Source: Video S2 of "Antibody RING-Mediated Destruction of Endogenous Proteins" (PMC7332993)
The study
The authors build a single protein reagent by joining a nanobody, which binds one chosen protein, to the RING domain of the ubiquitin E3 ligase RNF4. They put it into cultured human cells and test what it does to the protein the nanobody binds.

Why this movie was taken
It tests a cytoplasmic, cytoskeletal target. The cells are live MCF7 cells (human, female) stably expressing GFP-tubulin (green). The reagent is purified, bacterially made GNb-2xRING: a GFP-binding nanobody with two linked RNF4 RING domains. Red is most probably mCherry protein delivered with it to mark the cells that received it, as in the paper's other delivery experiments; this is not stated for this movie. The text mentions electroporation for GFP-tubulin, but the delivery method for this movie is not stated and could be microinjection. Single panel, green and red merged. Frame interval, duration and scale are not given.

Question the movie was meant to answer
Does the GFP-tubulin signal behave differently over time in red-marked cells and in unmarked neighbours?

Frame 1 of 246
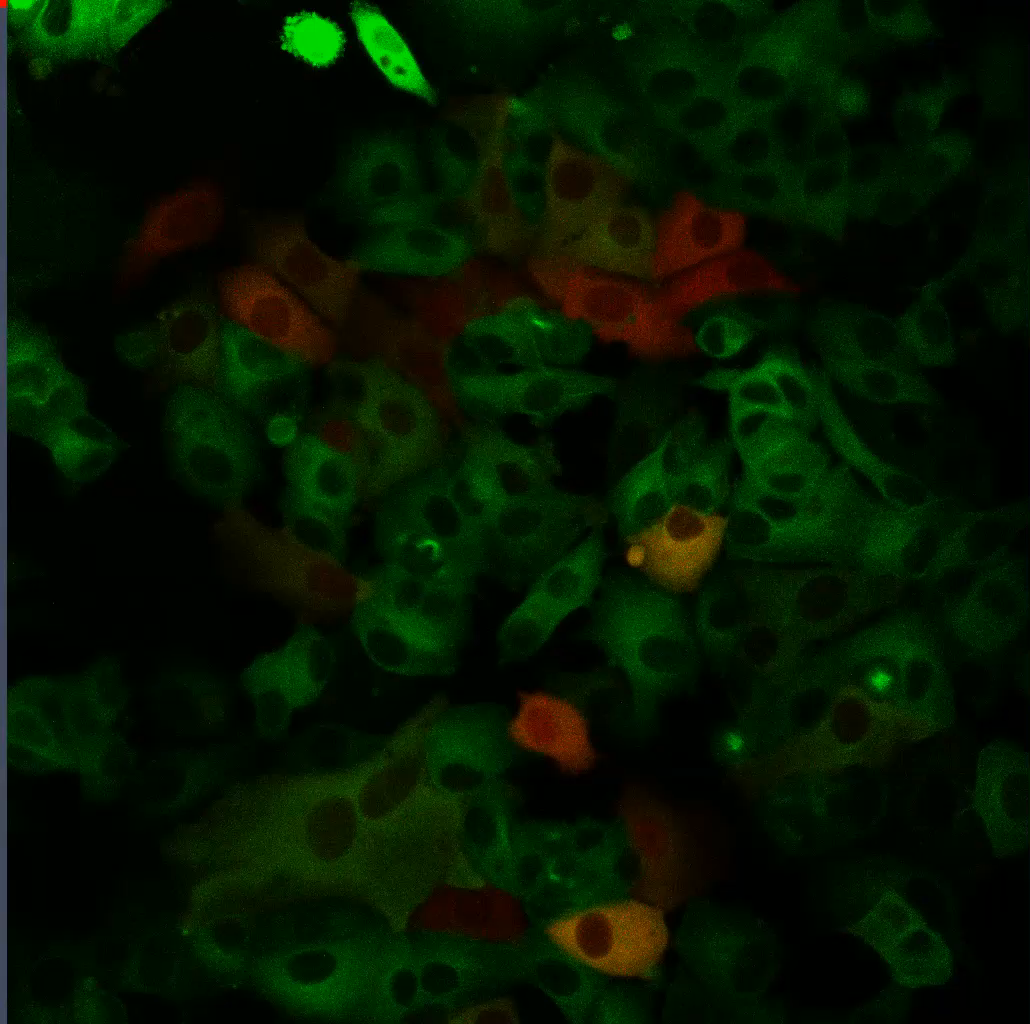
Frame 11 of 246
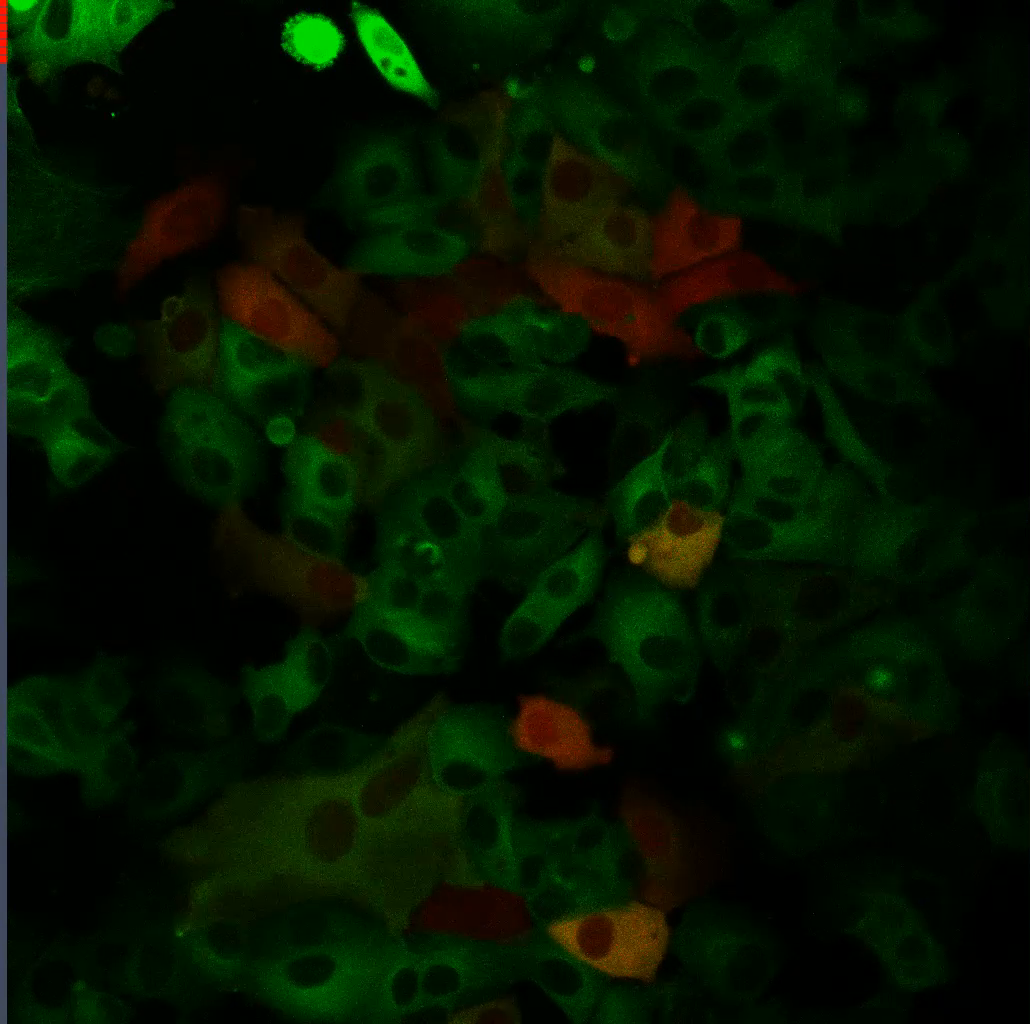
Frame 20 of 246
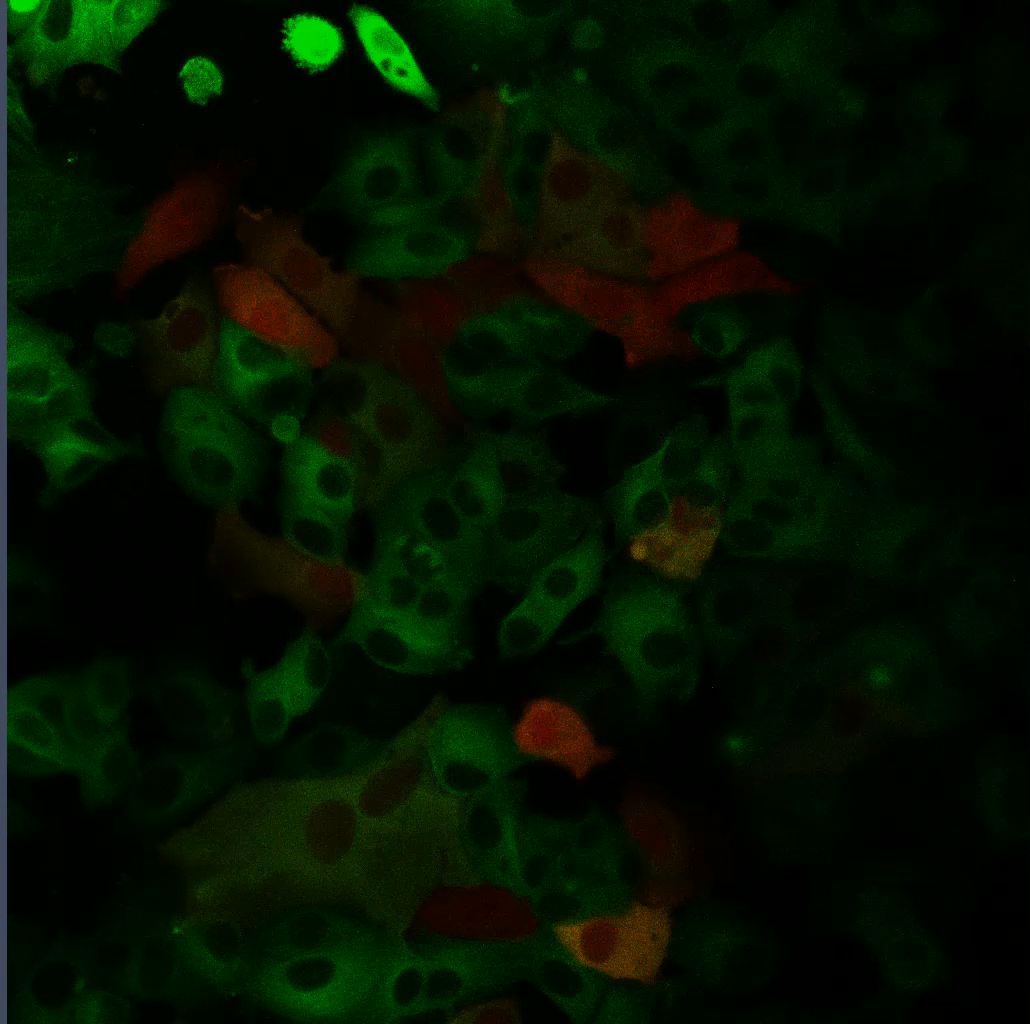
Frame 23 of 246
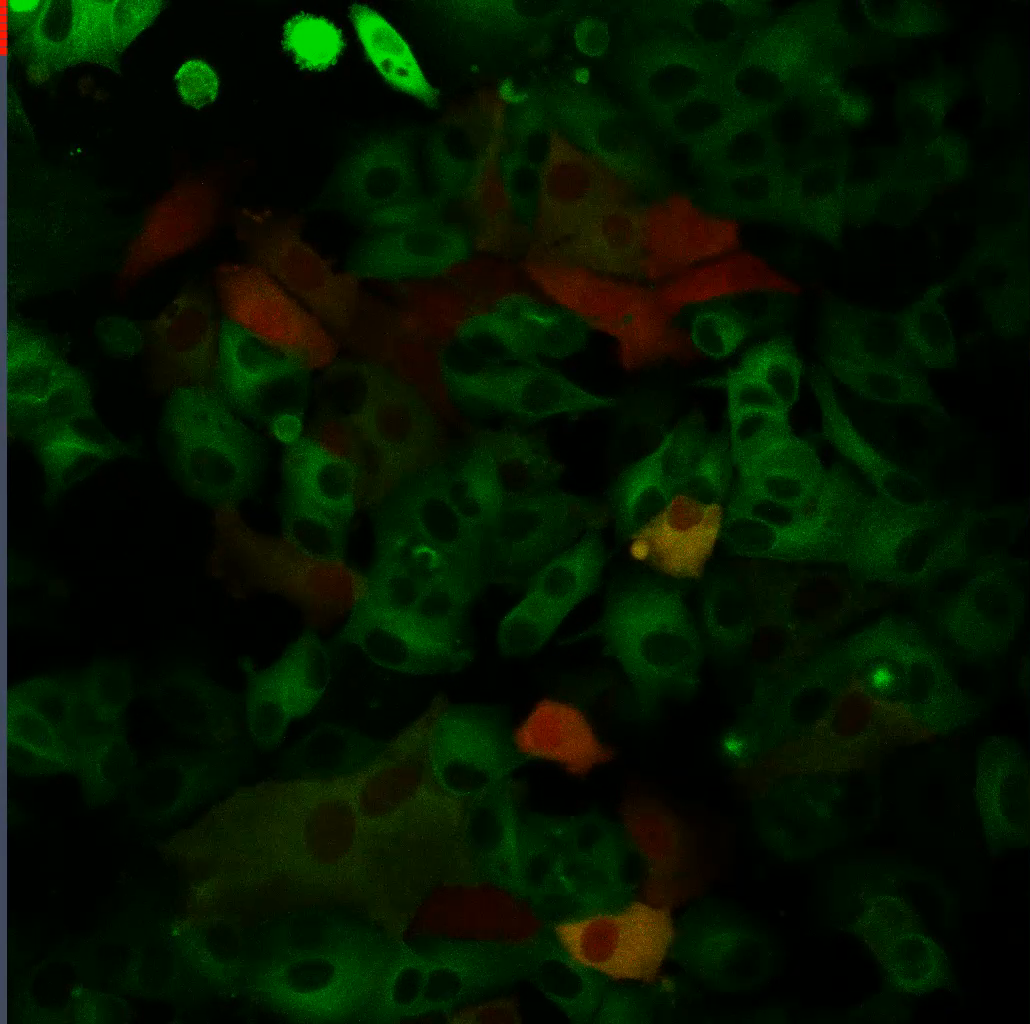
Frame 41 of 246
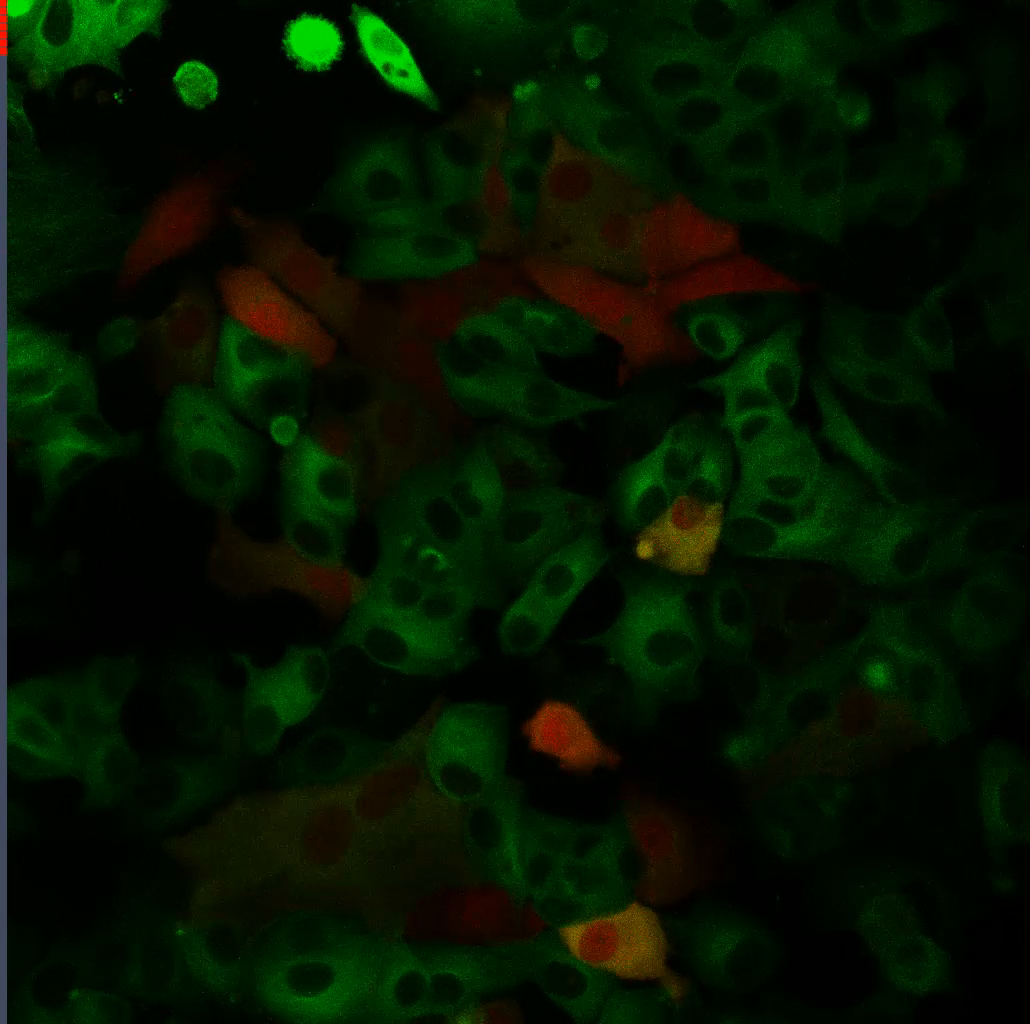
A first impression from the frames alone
Clearance does not rise with marker load: faintly marked cells clear GFP-tubulin, while two cells rich in both proteins keep it. Seen: the weakly marked cells lose GFP at steady mCherry by about frame 62, while both GFP-rich, mCherry-rich cells stay GFP-rich to frame 246. Known: a covalent nanobody-RING fusion need not bridge a separate E3, so a classical bifunctional hook effect is not the first expectation. Inference: the cell may have titrated its reagent with a very large GFP pool, saturated its E2, ubiquitin or proteasome capacity, or received mCherry with inactive or little reagent. The strongly marked upper cells are GFP-poor from frame 1, so high dose alone cannot be the block. That points to target load or cell state.

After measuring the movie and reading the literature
Two of nine green-rich injected cells keep GFP-tubulin
Among nine cells that were both injected and still green when filming began, five lost about 77-89% of their GFP-tubulin, two lost part, and the two that were most heavily marked lost none relative to the red marker; why those two failed was not tested.

What is missing comes first. No inactive-RING injection, reagent signal, viability probe or pre-injection frame exists, so the cause of the failure to clear cannot be tested, and the persistent group is two cells in one movie.

The contrast itself is in the pixels. Of up to 22 marked cells measured, nine were still green at frame 1. Five of these nine lost about 77-89% of their cytosolic GFP-tubulin, mostly by frame 62; two lost 27% and 47%; two, the bright lower and middle cells, ended at 1.19 and 1.03 of their start (the middle cell measured before it collapses). Green relative to red in these two is nearly flat over the whole cell. The middle cell's late brightening is shrinkage.

The title's rule, that clearance does not rise with marker load, is not established. The faint cells do not all clear: V and the upper binucleate cell clear partly. Several strongly marked cells are green-poor at frame 1, and the authors describe four arrowed ones as having lost GFP within 5 minutes. If so, high dose often acts fastest, before filming starts. The small red and orange cells, also strongly marked, hold a low residual that does not fall, which speaks for some limit at high dose.

The target-load cause is weakened. The two cells' green is high but within the range of unmarked-cell pixels, and they carry at least 3.6 times more marker per target than the four securely measured clearing cells. A larger pool before filming cannot be excluded. Cell state is possible: the middle cell is blebbed at the start and contracts at frames 153-162. The lower cell shows neither, and both admit mCherry to the nucleus as other cells do. I give individual-cell failure about 40%, dose saturation 25% and inactive reagent 20%.

Figure S4 boxes the middle cell for its cytoskeleton and marks partial clearance elsewhere; the lower cell is cut at the edge and not discussed. The only other movie gave no usable repeat, and its noisy count leaned the opposite way.

The nearest known work, single-cell Trim-Away, already reports variable response weakly tied to delivered antibody; ligase limitation and dose-dependent degron kinetics are also known. What remains is a small case: in 2 of 9 green-rich cells, a bright co-injected marker did not predict clearance.

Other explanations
1. Very high dose saturates E2, ubiquitin or proteasome, about 25%. FOR: both failures are among the three reddest cells by whole-cell mean; the third (small red) and the orange cell hold a residual of 14-19. AGAINST: these two are still far below the persistent cells' 37-61, and R2-R4 at red 66-75 are green-poor from frame 1. Their starting green before injection is unknown. Needs a dose series and added ubiquitin/E2.
2. Large GFP pool titrates reagent, about 10%. Start green (raw 78, 62-64) lies around the 90th-99th percentile of unmarked-cell pixels (60, 72, 171), so high but not outside it. Marker:target is at least 3.6-fold (middle) and 4.8-fold (lower) above the four secure clearing cells. A larger pool before frame 1 cannot be excluded.
3. Little active reagent despite marker, about 20%. Same mix, but aggregation or unequal stability is possible; needs reagent imaged.
4. Bleed or display artefact, below 3%: survives bleed 0.2; R4 is red with green/red 0.12.
5. Free GFP fragment, about 5%: nuclear/cytosolic green stays below 0.5, but it did rise, 0.10 -> 0.31 (lower) and 0.26 -> 0.45 (middle), which goes against full exclusion.
6. Classical hook effect: not expected for a covalent fusion (established knowledge).

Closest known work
Nearest: PMC9806799 (opened), single-cell Trim-Away. Same: cell-to-cell variation in delivered antibody, target and ligase, and only a weak negative correlation between delivered antibody and remaining target. Differs: fixed cells, antibody plus TRIM21, endogenous mTOR. Left as new: live traces showing 2 of 9 green-rich injected cells not clearing despite high co-injected marker.
PMC5733393 (opened), Trim-Away: TRIM21 must be in excess for complete degradation. Differs: these two cells have more marker per target than the secure clearing cells.
PMC9273210 (opened), auxin degron: kinetics depend on dose of target, ligand and TIR1; not all cell types competent.
PMC10105713 (opened): TRIM21 RING-nanobody degrades oligomeric, not monomeric, GFP; reagent class only.
PMC8533776 (opened): TRIMbody; no per-cell dose analysis in passages read.
PMC7332993: the source.

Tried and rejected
Target-load titration (marker:target points the other way, though L and DL with ratios 1.4 and 2.7 also lost 77% and 60% from low starting green, so the ratio predicts poorly). Bleed-through (three coefficients). Bleaching (unmarked upper-right field rises 24.9 -> 28.9). True green rise in the middle cell (contraction). Red against fraction lost (floor effect). Filament texture as a sign of reagent binding (one unmarked cell equally smooth, CV 0.04). Video S1 count (too noisy). 'Ref b' and 'ref f' fell partly on marked cells and are not unmarked references; middle-cell tracking region invalid after frame 153, mask used instead. My first draft's 'four-fold or more' ratio and 'equally red cells cleared' were too strong and are corrected here.

